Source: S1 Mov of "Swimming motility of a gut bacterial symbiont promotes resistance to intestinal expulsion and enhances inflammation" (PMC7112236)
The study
The authors colonize germ-free larval zebrafish with a single strain of a zebrafish gut Vibrio (ZWU0020) and use light sheet fluorescence microscopy of live, anaesthetised larvae to ask what swimming motility and chemotaxis do for the bacteria in the intestine.

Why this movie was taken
It compares three strains inside the gut: wild type (label "wt"), Δmot (lacks pomAB, the polar flagellar motor) and Δche (lacks cheA2, a kinase needed for chemotaxis). The bacteria constitutively express a fluorescent marker (dTomato), shown in greyscale; some host tissues (yolk, swim bladder, ventral skin) can autofluoresce. Four real-time clips play in a montage: three centred on the foregut, one per strain, then Δche in the midgut ("che-midgut"), whose intensities are log-transformed, so its brightness is not comparable. Printed clock in seconds, 0.00 at the first frame and 8.88 at the last; it probably restarts with each clip. The caption says 24 h after inoculation, the main text 48 h. Scale bar 50 µm.

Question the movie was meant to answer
How are the bacteria of each strain arranged in the gut, and do they move?

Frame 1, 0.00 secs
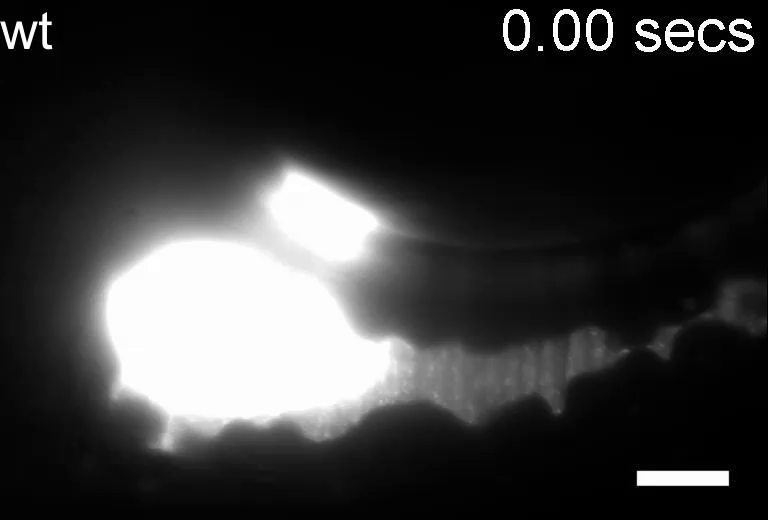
The system is a one-species gut community: wild-type Vibrio living in the lumen of a larval zebrafish intestine that was germ-free before inoculation. The lumen is walled by a folded epithelium. It is wide in the anterior foregut bulb and narrows toward the midgut, and in living larvae peristalsis mixes the contents and pushes them toward the vent. Each Vibrio cell swims with a polar flagellum driven by the PomAB motor, while CheA2 relays chemoreceptor signals that bias its swimming. Removing the motor or the kinase tests whether staying in the foregut requires swimming itself or also steering.

Here wild-type cells have filled the foregut. Their dTomato merges into one saturated mass roughly 150 µm long, so density inside it cannot be judged. Along its ventral edge and behind it, dimmer, finely speckled signal reaches into the recesses between the dark epithelial folds, suggesting that cells lie close to the wall as well as in the central lumen. Signal thins toward the midgut; the vertical streaks there may be light-sheet shadows. The separate bright patch dorsal to the mass is probably host autofluorescence, perhaps near the swim bladder, though bacteria cannot be excluded. One frame cannot show swimming; flicker at the dimmer margins would be the place to look.

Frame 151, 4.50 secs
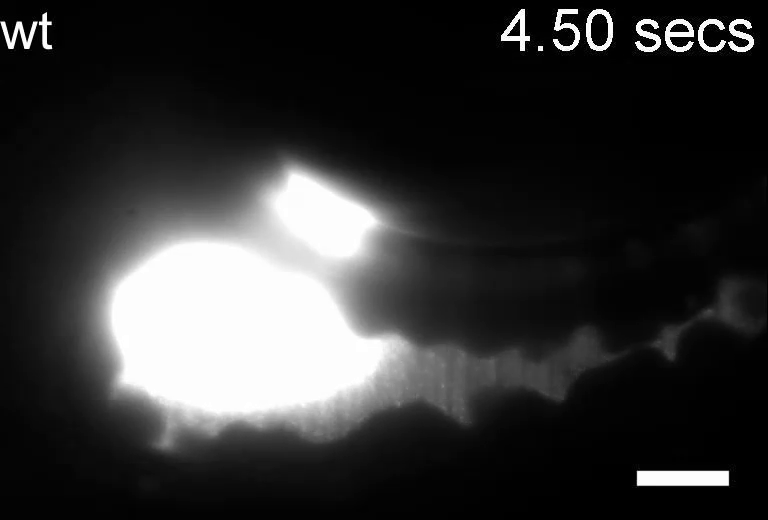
Individual wild-type cells are most likely swimming in the fringe around the core. Before the neighbouring wall moves, the speckles behind the core already change pattern within about 0.1 s, and most bright points last under 0.3 s before leaving the imaged plane. Steps that can be linked between frames correspond to roughly 5-30 µm/s in several directions, while the larger recesses stay recognisable. That is too fast and too disordered for a stuck aggregate, and hard to explain by slow flow, though cells inside the saturated core cannot be seen.

The gut wall also moves, first far from the bulb. The narrow end of the channel closes in from about 0.7 s, and the wider stretch just behind the bulb narrows by about 10-13 µm between 3 and 4.6 s. This order fits a weak contraction spreading toward the head, although tissue shifting through the light sheet could add to it. No bulk of bacteria is carried toward the vent.

The core keeps its place. Its saturated outline shrinks by a few micrometres on nearly every side while the surrounding haze and the dorsal patch also dim, so fading fluorescence (probably bleaching) explains this better than cells leaving.

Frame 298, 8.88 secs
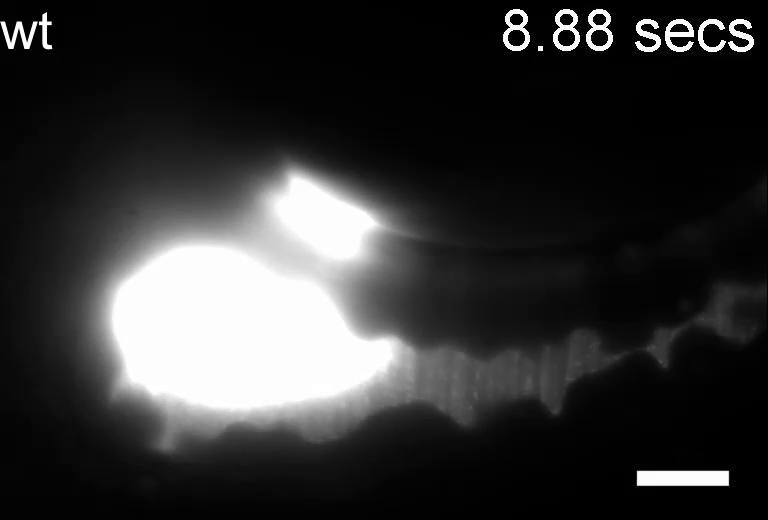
The gut wall just behind the bulb partly relaxes: folds that had closed in draw apart between about 4.6 and 6.5 s, regaining roughly half of the lost width, and the ventral recess between them deepens as speckled signal occupies it. Closing then reopening within seconds supports a weak, local muscle contraction, though tissue moving through the light sheet remains possible. Farther back, the narrow channel and the pocket beyond it also widen by the end.

The wild-type population keeps its arrangement, with the dense core still in the bulb and no bulk transport toward the vent. The core's posterior edge moves back out by about 4 µm as the wall relaxes, and the speckled signal behind it stays about as bright as at 4.5 s. The ventral fringe dims further along with the haze around the core, so this is probably continued bleaching and not a loss of cells.

In the narrow channel, bright points appear and disappear within a few tenths of a second, probably single cells or small groups crossing the imaged plane. Because this turnover continues after the wall has slowed, it fits a largely planktonic, swimming population better than flow driven by the contraction. The motorless strain is the informative comparison.

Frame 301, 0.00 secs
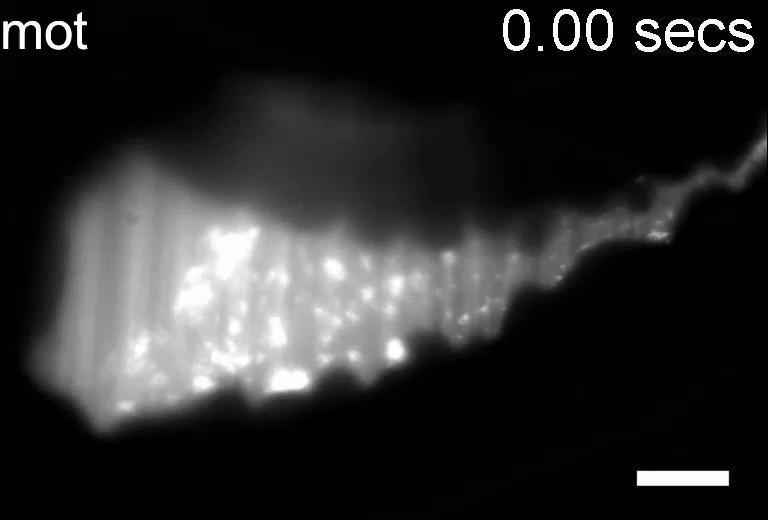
The system is now a different fish, colonized by Δmot, whose cells lack the PomAB motor and so cannot rotate their flagella. In place of the wild-type saturated mass, this population is broken up in the foregut lumen. Irregular clusters up to roughly 25 µm across lie among many smaller clumps and points that may be single cells. They sit mainly behind the front of the bulb and toward its ventral side, some against the epithelial folds, with small points continuing into the narrow channel.

Non-swimming cells probably stay beside their daughters or are gathered by mucus and gut mixing. In other zebrafish gut bacteria, aggregates are more easily expelled by peristalsis, but nothing here shows transport yet.

The anterior bulb glows smoothly without resolved cells, which could be out-of-focus bacteria or host and luminal autofluorescence. Total abundance therefore cannot be compared by brightness, especially if display scaling differs. Immobility remains to be tested: do the clumps keep their positions, or move only with the gut?

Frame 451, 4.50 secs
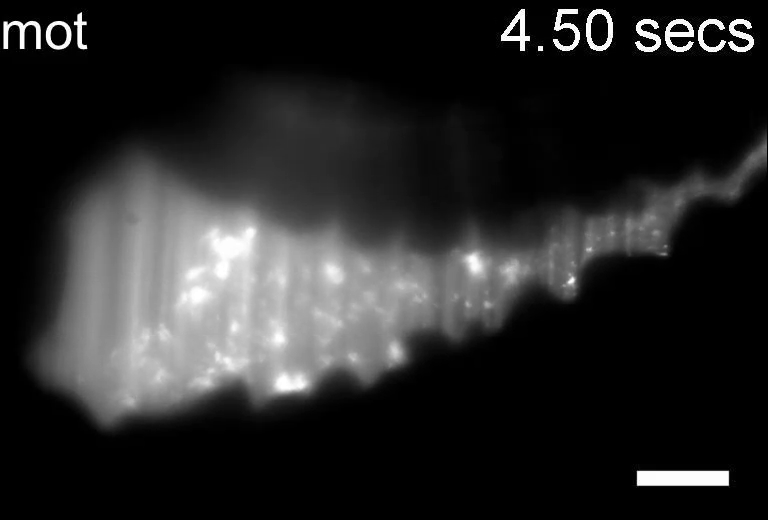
The gut wall moves while most Δmot cells stay where they were, as expected of bacteria that cannot propel themselves. In the bulb, the larger clusters keep their shapes and spacing over 4.5 s, including those against the ventral folds. Several fade in place, probably because they drift out of the light sheet rather than disperse. Unlike the wild-type fringe, whose speckles rearranged between sampled moments, this pattern remains recognisable.

Behind the bulb, the neck of the lumen narrows by about 2.3 s and the next ventral recess shifts several micrometres toward the vent and deepens, consistent with a local muscle contraction. Two clumps brighten near the dorsal side of the narrowing between about 2.3 and 3 s, then dim. With no visible path leading to them, gut motion probably brought them into the imaged plane. Small points shift along with the moving recess and channel, so passive carriage can explain them. No cluster is seen expelled.

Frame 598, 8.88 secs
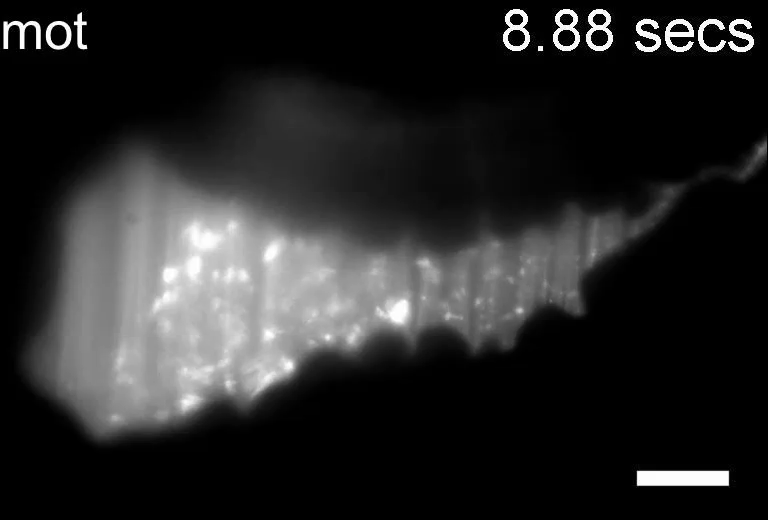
The gut now contracts harder and redistributes the Δmot population. Closure of the distal channel starts far from the bulb at about 5.3 s and advances headward roughly 40 µm by 6.8 s, leaving only a thread. Overlapping with it, the neck behind the bulb narrows from about 6 s, is tightest at about 7.1-7.6 s and then reopens, while the ventral wall of the posterior bulb folds inward after about 7 s. Both the closing channel and the neck-to-bulb narrowing progress toward the head, which suggests a retrograde contraction, although the stretch between them widens and tissue crossing the light sheet could contribute. Retrograde contractions are regular in larval zebrafish and may mix food in the anterior gut (PMC7859111).

Δmot clusters move with this mixing. The large dorsal clusters shift about 11-15 µm forward in the bulb and keep their grouping. Near the neck, a clump brightens and drifts about 10 µm headward as the neck closes, then moves about 20 µm toward the vent as it reopens. The cluster on the ventral fold is drawn out along the wall and dims, perhaps sheared or leaving the imaged plane. Neighbouring clusters shift together, as expected of passive carriage without a motor. The exchange is local: no cluster is seen passing through the closed distal channel.

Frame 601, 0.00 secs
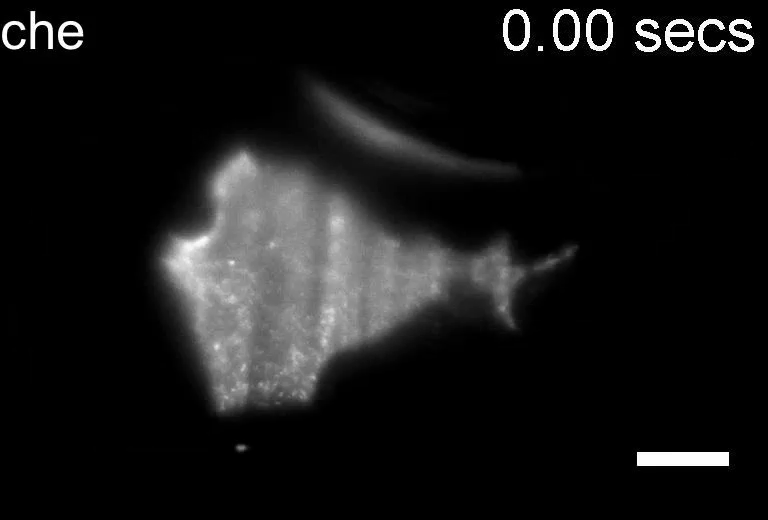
The system is now a third fish, colonized by Δche. These cells keep the PomAB motor but lack CheA2. In related bacteria, losing this kinase stops CheY phosphorylation, so the motor rarely switches direction and cells swim without steering by chemical cues.

In the foregut bulb, Δche cells form no saturated core like wild type and no large clusters like Δmot. Instead, fine points, probably single cells or small groups, are concentrated toward the ventral wall, over a hazy background that fills the lumen. The haze could be out-of-focus bacteria or host and luminal autofluorescence, so abundance cannot be judged from it. Behind the bulb, the lumen is constricted, then opens into a small pocket and a thread-like channel, perhaps a contraction or simply its shape in this plane. The dorsal arc is probably autofluorescent swim bladder wall.

Ventral cells could be settled, trapped in mucus or swimming. Motion independent of the wall would indicate that swimming persists without chemotaxis.

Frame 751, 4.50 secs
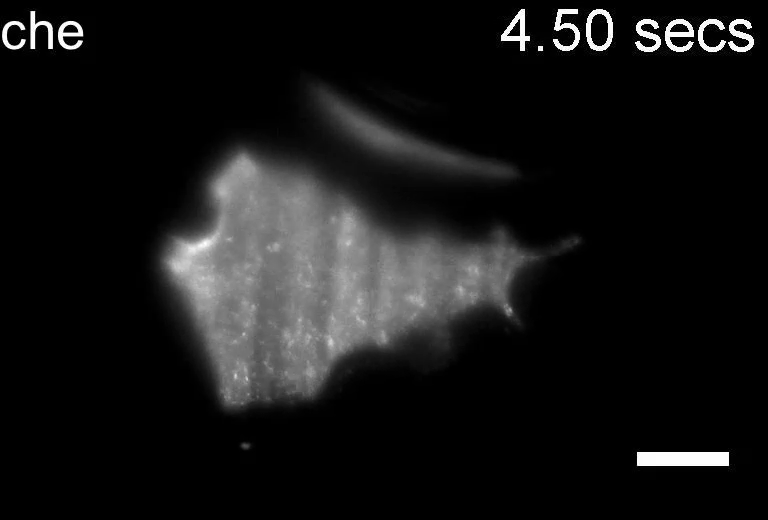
The neck behind the bulb relaxes, joining the small pocket to the foregut lumen. It roughly doubles in width, mostly between about 0.5 and 2.5 s, so the earlier constriction was probably a contraction rather than fixed anatomy, though the tissue could also have shifted through the light sheet. From about 2.5 s the wall just headward of the neck opens too, and a faint ventral recess begins to fill with hazy signal. The distal channel stays thread-like, and no net transport toward the vent can be followed.

In the bulb, Δche points change pattern within about 0.1 s, although the anterior and ventral walls move by only a few micrometres. Points last a few tenths of a second in the imaged plane, and steps that can be linked correspond to roughly 5-30 µm/s without a shared direction. Δmot clusters, by contrast, moved no more than about 2 µm over a similar interval, and when the gut carried them they shifted together. This strongly favours motor-driven swimming that persists without CheA2, with flow from the opening neck at most a contribution. Points remain most frequent ventrally while individual positions change, arguing against a wholly stuck ventral layer. Whether the cells are steering cannot be judged from such short tracks.

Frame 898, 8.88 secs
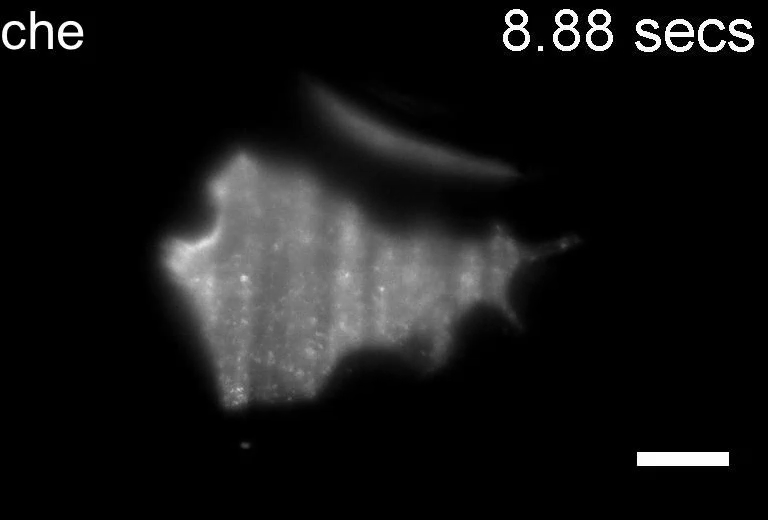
The relaxing gut wall finishes opening a ventral recess just behind the bulb, and Δche cells occupy it. The hazy signal already present at 4.5 s keeps strengthening, mostly until about 6.3 s, while the recess deepens by a further 5-10 µm to roughly 25 µm, bounded by a fold. Points appear along its far edge by about 5.2 s; after about 6.5 s the outline is nearly steady and the signal rises only slowly. Because it fills gradually as the wall opens, luminal contents have probably spread into it, though a fold moving into the light sheet would also sharpen gradually. The neck stays open and the distal channel thread-like, with no bulk passage toward the vent.

In the bulb, the walls hold almost still while the points keep changing pattern just as fast as before the opening slowed, strengthening the case for motor-driven swimming without CheA2. They remain commonest ventrally, especially in the anterior ventral corner, where some could be trapped or slow. Compared with Δmot, losing chemotaxis leaves this foregut population largely dispersed and motile; lack of steering still cannot be shown without longer tracks.

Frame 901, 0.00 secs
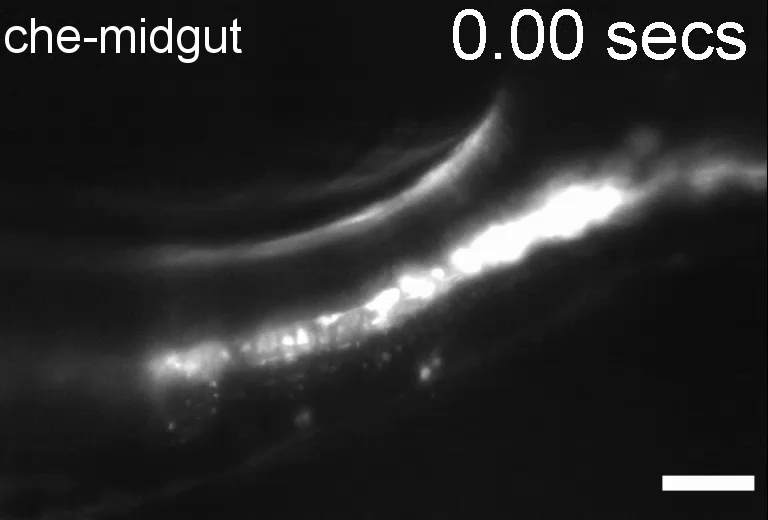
The Δche population also occupies the midgut, where it is packed very differently from the foregut. Its signal follows the narrow lumen beneath the posterior swim bladder and includes a saturated mass about 100 µm long and 20-25 µm wide. Smaller clumps line up on its headward side, and a dimmer strand continues toward the vent. The earlier description of Δche as largely dispersed therefore applies only to the foregut.

The mass is probably aggregated cells, perhaps bound by mucus and compacted by peristalsis. Cells that swim without steering may be less able to hold their place in the foregut and be carried here, but local growth could also build such a mass and no transport has been seen. Saturation hides individual cells, and the log transform rules out comparing abundance with the foregut.

The finer, striated signal headward could be bacteria between epithelial folds or host autofluorescence, as could the scattered points ventral to the lumen. The next test is whether the mass moves as a unit with the gut or swimmers leave its edges.

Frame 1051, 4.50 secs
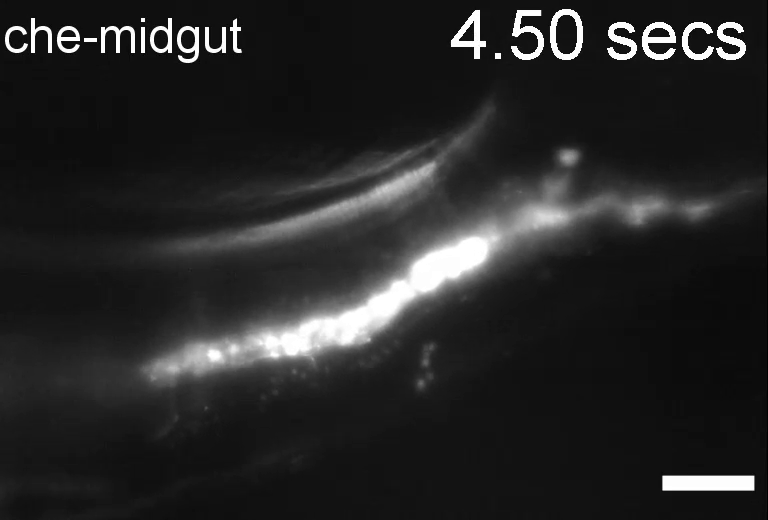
The midgut carries the Δche cord toward the head, opposite to expulsion, and compresses it. Material at the mass's vent-side end moves about 35 µm headward, clumps in the middle about 18 µm and those at the headward end only about 5 µm. The clumps between therefore close up into an almost continuous cord by about 2-3 s. A gap opens near the rear by about 1 s, and the smaller piece behind it follows headward while dimming. With that piece included, the mass shortens only from about 96 to 80 µm, so its larger apparent retreat comes mostly from the rear piece dimming, perhaps as it leaves the light sheet or is pinched. A retrograde contraction or longitudinal shortening of the gut probably drives this.

A rounded patch dorsal to the vent-side strand also shifts roughly 40 µm headward, and the strand moves about 35 µm and bends, suggesting that gut and contents move together. The swim bladder tip moves only about 7 µm, so the whole fish did not simply shift.

The aggregated cells thus appear passively carried, whatever their motors are doing; no swimmers are clearly seen leaving, though saturation and tissue motion could hide them. The largest ventral point group moves less than 10 µm, making it more likely extraluminal host autofluorescence.

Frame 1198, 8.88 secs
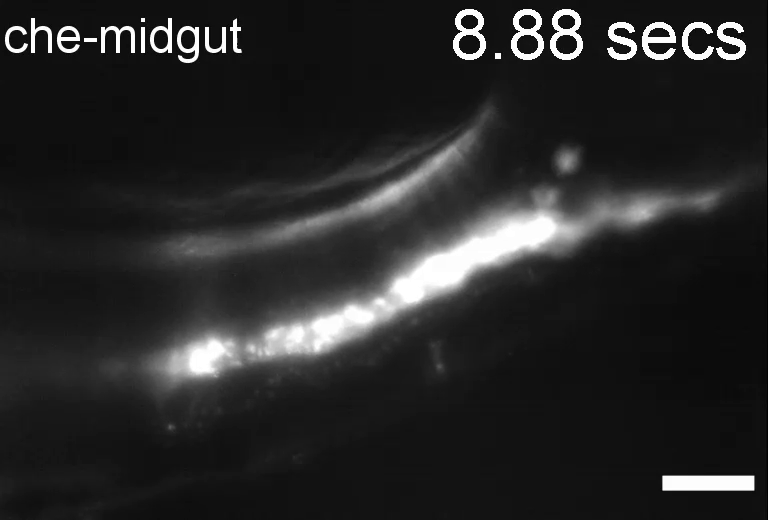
The headward displacement now reaches the front of the midgut cord and largely persists. Between about 4.8 and 6.5 s, Δche clumps at the headward end slide another 15-20 µm toward the head, after the vent-side part had already moved. The vent-side end stops at about 5.3-5.8 s and recoils only about 9 µm. This sequence, vent side first and head side last, supports a contraction or shortening that travels headward.

At the headward end, a clump brightens from about 5 s as it slides, while the adjoining cord becomes patchier, either because cells are gathered there or because they enter the imaged plane. The rear piece brightens, still separate, and rejoins the mass by about 6.7 s, so the saturated region is again about 90 µm long; compression has mostly relaxed.

After about 6.7 s little changes. The cord rests roughly 20 µm (front) to 40 µm (rear) nearer the head than at 0.00 s. The dorsal patch keeps a similar shift while the swim bladder tip has moved only about 9 µm, so much of this is probably gut wall and contents moving together, and not cells pushed along the lumen. No swimmers are clearly seen leaving. Δche is thus dispersed and motile in the foregut, yet packed and passively carried in the midgut. Poor foregut retention could explain this, but no cells are seen making that transfer.

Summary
Each larval gut holds one Vibrio strain in a lumen that its muscular wall repeatedly reshapes; bacterial position depends on swimming, adhesion between cells and this mixing. In the wild-type clip, a dense mass fills the foregut bulb from 0.00 to 8.88 s, while speckles along the folds change within about 0.1 s. The channel narrows, first far from the bulb (from 0.7 s), then just behind it (3-4.6 s), and partly relaxes by 6.5 s.

Δmot cells, lacking the flagellar motor, form clusters and small clumps. These move no more than about 2 µm to 4.5 s, then shift in groups as the distal channel closes (5.3-6.8 s) and the neck pinches (tightest at 7.1-7.6 s).

Δche cells in the foregut are mostly fine points, commonest ventrally, that move fast while the bulb wall barely does. The neck opens at 0.5-2.5 s and a ventral recess fills gradually, mostly from 2.5 to 6.3 s. In the midgut, Δche forms a packed cord that is carried headward, vent side first, compressed, then re-extended, and rests 20-40 µm nearer the head. No clip shows expulsion.

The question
The movie answers both parts well outside the saturated regions. The 0.00 s foregut frames show a dense wild-type core with a speckled fringe, Δmot clusters, and dispersed Δche cells; the che-midgut frames show Δche aggregated into a cord. Wild-type fringe cells and foregut Δche cells move individually: their patterns change within about 0.1 s, and short linked steps correspond to roughly 5-30 µm/s, even beside a nearly still wall. Δmot clusters show no such steps and move together with the gut, best seen from 0.00 to 4.5 s. Elsewhere, this wild-type strain is described as mostly single, highly motile cells (PMC8514234).

Saturation hides motion inside the wild-type core and midgut cord. Gradual dimming, probably bleaching, also shrinks the core's outline, so small brightness changes do not report cell loss. Tracks are too short to test steering, and one fish per clip cannot establish strain-wide patterns.

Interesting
1. The gut may push contents headward. In the Δmot clip, narrowing advances headward at about 5.3-7.6 s; in the midgut, the Δche cord shifts headward from vent side to front and stays displaced; even the wild-type narrowing begins distally. Retrograde contractions are known in larvae and may mix anterior contents (PMC7859111), so they could return non-swimmers to the foregut. Fairly sure of the motion, unsure of transport along the lumen, since tissue beside the midgut moved too. Test: longer volumetric imaging with inert beads and gut-wall tracking, including *ret* mutants lacking enteric neurons.

2. Δche cells without chemotaxis are dispersed and motile in the foregut but aggregated in the midgut. Region, mucus or compaction may therefore govern aggregation as much as genotype. Fairly sure of the contrast, unsure of the cause; a companion time-lapse of a Δche larva shows foregut cells and a midgut cord together for hours, so both states can coexist in one fish. Test: follow marked foregut cells to see whether they join the cord, with labelled mucus.

3. Wild-type signal enters the recesses between epithelial folds (0.00 s) and flickers there, possibly bringing motile cells near host tissue and stimulating it. Sure of the signal there, unsure of contact. Test: label epithelial membranes, measure distances, and compare a *tnfa* reporter across strains.

